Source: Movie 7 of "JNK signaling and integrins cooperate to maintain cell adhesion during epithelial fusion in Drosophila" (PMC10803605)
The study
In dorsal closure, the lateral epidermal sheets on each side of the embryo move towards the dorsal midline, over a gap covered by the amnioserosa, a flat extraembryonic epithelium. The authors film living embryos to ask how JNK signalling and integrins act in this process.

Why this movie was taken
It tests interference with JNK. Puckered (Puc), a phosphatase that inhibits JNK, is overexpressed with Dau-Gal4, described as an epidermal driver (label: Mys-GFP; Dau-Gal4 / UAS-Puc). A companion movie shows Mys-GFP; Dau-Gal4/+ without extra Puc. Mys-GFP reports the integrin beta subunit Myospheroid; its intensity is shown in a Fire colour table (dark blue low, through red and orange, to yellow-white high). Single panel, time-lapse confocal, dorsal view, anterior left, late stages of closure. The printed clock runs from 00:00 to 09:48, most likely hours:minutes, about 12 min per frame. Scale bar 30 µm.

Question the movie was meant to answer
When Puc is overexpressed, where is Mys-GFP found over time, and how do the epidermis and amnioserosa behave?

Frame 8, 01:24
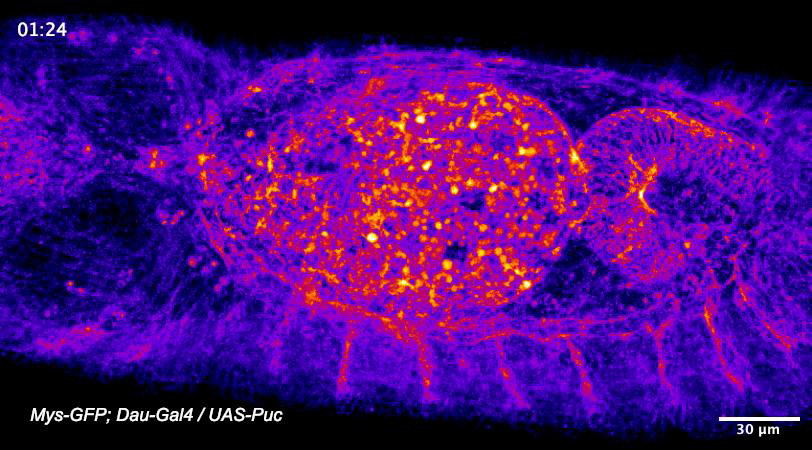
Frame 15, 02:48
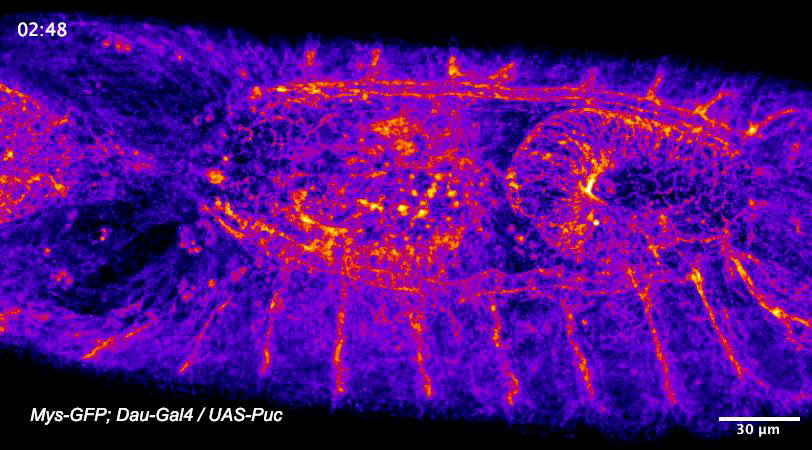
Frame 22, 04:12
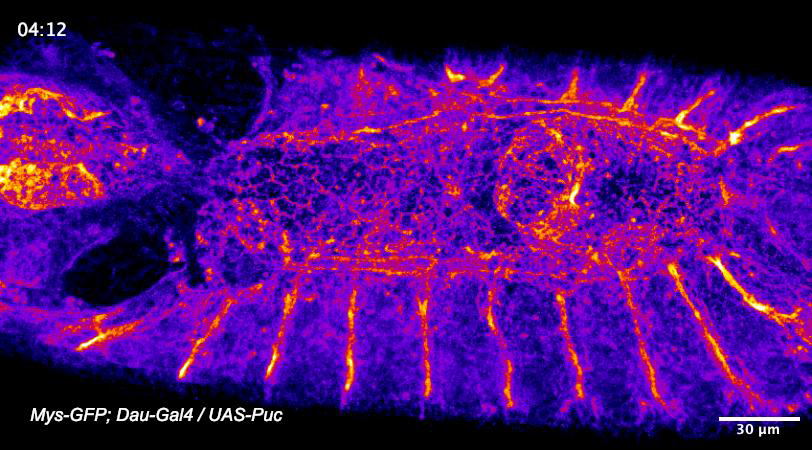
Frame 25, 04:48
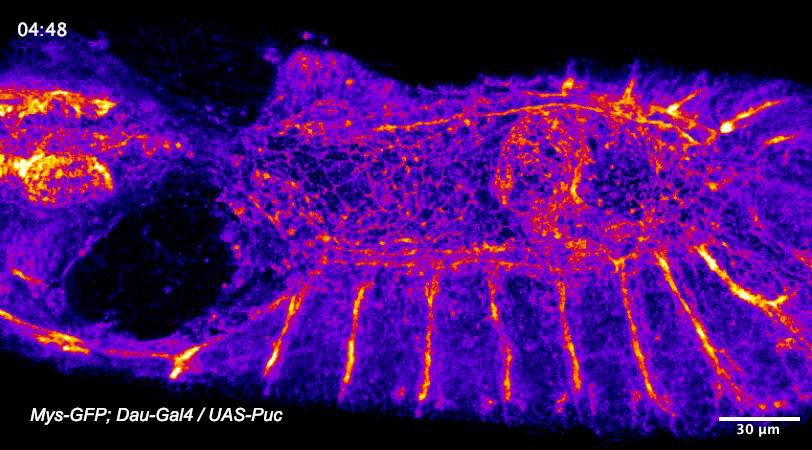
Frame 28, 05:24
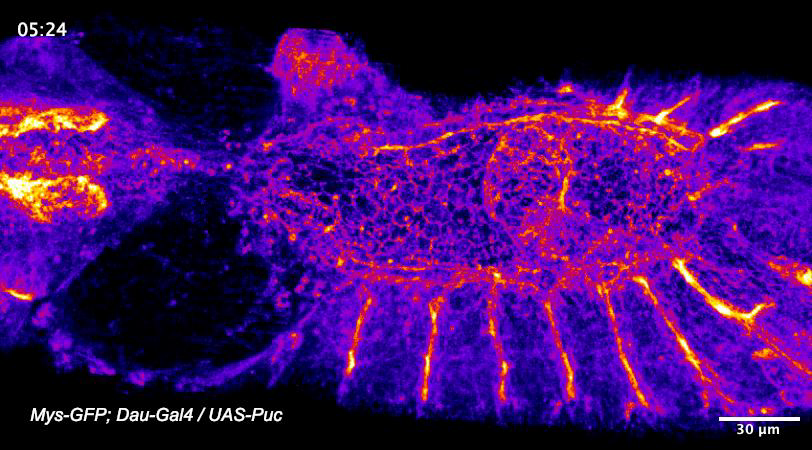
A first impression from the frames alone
The first dorsal hole opens, pauses for about an hour, then enlarges when a second gap joins it. In the frames, a slit appears from 02:24 to 02:48 and lengthens until about 03:12. From 03:36 to 04:12 it stays similar in length while becoming rounder. At 04:12 a separate narrow dark gap is visible just posterior to it, divided from it by a thin partition carrying ring-bearing cells. The partition thins and is lost from 04:24 to 04:48, and the opening then jumps in size. The notes treat this as continuous growth. Inference: the tissue may hold a hole in mechanical balance until a second tear next to the trunk margin removes the remaining bridge, so final failure may depend on the loss of that bridge.

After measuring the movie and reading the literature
Fly embryo tear stalls, then widens again
In the one fly embryo filmed with a blocked stress signal, a tear behind the head stayed nearly the same size for about an hour, then grew almost fivefold in the next hour, starting as the thin strip between it and small neighbouring gaps gave way.

With extra Puckered, the thin epithelium behind the head splits on both flanks. The tests that would show why (bridge cutting, faster frames, depth, more embryos) cannot be run here, so what follows is a measured sequence in one embryo, not a mechanism.

The lower-flank hole rises from 129 to 723 um2 between frames 14 and 17, stays at 588-760 um2 from 03:12 to 04:12 while the slit shortens and widens, and reaches 3643 um2 by frame 27. The plateau slope is 64-121 um2/h against 2631-3176 afterwards at four thresholds. Looser thresholds blur the plateau by including dim tissue, and the posterior rim creeps 5 um before regrowth. So total area pauses, although the rim is not still.

Small gaps are visible behind the hole at frames 21 and 22, about 25 um2 for the slit; fainter spots occur there earlier. The direct barrier between hole and slit falls from 28 to 5 between frames 22 and 23, as regrowth starts. A lateral remnant goes by frame 25, when growth is greatest. At 12 min sampling, bridge loss and regrowth share an interval, so cause and consequence cannot be separated. At frame 22 a dim dorsal route already joins the two. The gap is too small to account for the area gained.

The opposite hole grows from 121 to 1696 um2 between frames 16 and 20 and then levels. Gains of the two holes correlate negatively (Spearman -0.63, p 0.039, 11 serial intervals), but four intervals do not alternate, and the opposite hole runs off the embryo outline. Load sharing is thus possible, not shown. Head structures slide back without a step.

The pause with joining appears in 0 of 5 other movies. Adjoining tears appear in 2 of 5, both integrin mutants, and in the paper's Fig. 4J. The control has no hole; hep1 has paired holes without a clear pause. No second Puc embryo exists among the movies.

The paper says that holes form; its five figures and supplementary PDF do not show the pause or joining. Stop-and-go cracking is known in stretched cell sheets, and tearing late in closure in other mutants. What is left as new is the timing in a single embryo. Useful next: fast imaging of both flanks with a membrane marker, and cutting the bridge during the pause.

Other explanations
Rivals may act together, so figures do not add to 100.
1) Load sharing with the opposite hole (about 30%). Frame-to-frame gains over 11 intervals (f17-27) correlate negatively: Spearman -0.63, p 0.039, Pearson -0.58. That p value is optimistic: one pair of holes, serial data, test chosen after seeing the curves. Of 11 intervals, 3 (f18-20) have the opposite hole growing while hole 1 is static and 4 (f23-26) have hole 1 growing with the opposite hole near level. Against: both grow at f17 and f27, both are nearly static at f21-22, and hole 1 grew 299 um2 in the interval when the opposite hole first appeared (f16). The opposite hole reaches the embryo outline at about f20, so its levelling may be geometric.
2) Steady loading by head and trunk movement (about 30%). The head-structure edge moves from x=62 px (f15-16) to 110 (f25) with no step at f22-25; a sudden head movement is not supported.
3) Gap and partition in another layer, or shed cells over deeper dark space (about 20%). The gap is nearly as dark as the hole (minimum 4.1) and later belongs to it, but depth is not shown.
4) Display, threshold, drift or splice artefact for the area plateau (about 3%): four tight thresholds agree, no splice.

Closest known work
PMC11525174 (opened by search passages), nearest: stretched MDCK monolayers crack with alternating rapid propagation and pauses until complete failure. Same: stop-and-go rupture of an epithelium. Different: culture under imposed strain; no joining of a second gap in the passages read.
PMC9553006 (opened by passages): septate-junction mutants; epidermis tears from amnioserosa late in closure (87.5% cora, 50% Mcr, 100% Nrx-IV). Different: other genes; no pause or joining in the passages read.
PMC10803605 (source): detachment at multiple positions in hep; holes with Puc.
Left as new: only the timing in one embryo, an about 1 h plateau and then regrowth at bridge loss.

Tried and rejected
Looser thresholds merged the hole with dim dorsal tissue. Kymographs of Videos 3, 5 and 9 were too textured. Sudden head movement as trigger was not supported. Registration was unreliable where tissue was lost. Alternation of the two holes as a firm result was downgraded: only 7 of 11 intervals fit. The barrier test cannot score the lateral remnant after f22, because its darkest point then lies inside the main hole. Searches for merging holes or arrested tears in embryos gave no closer match.

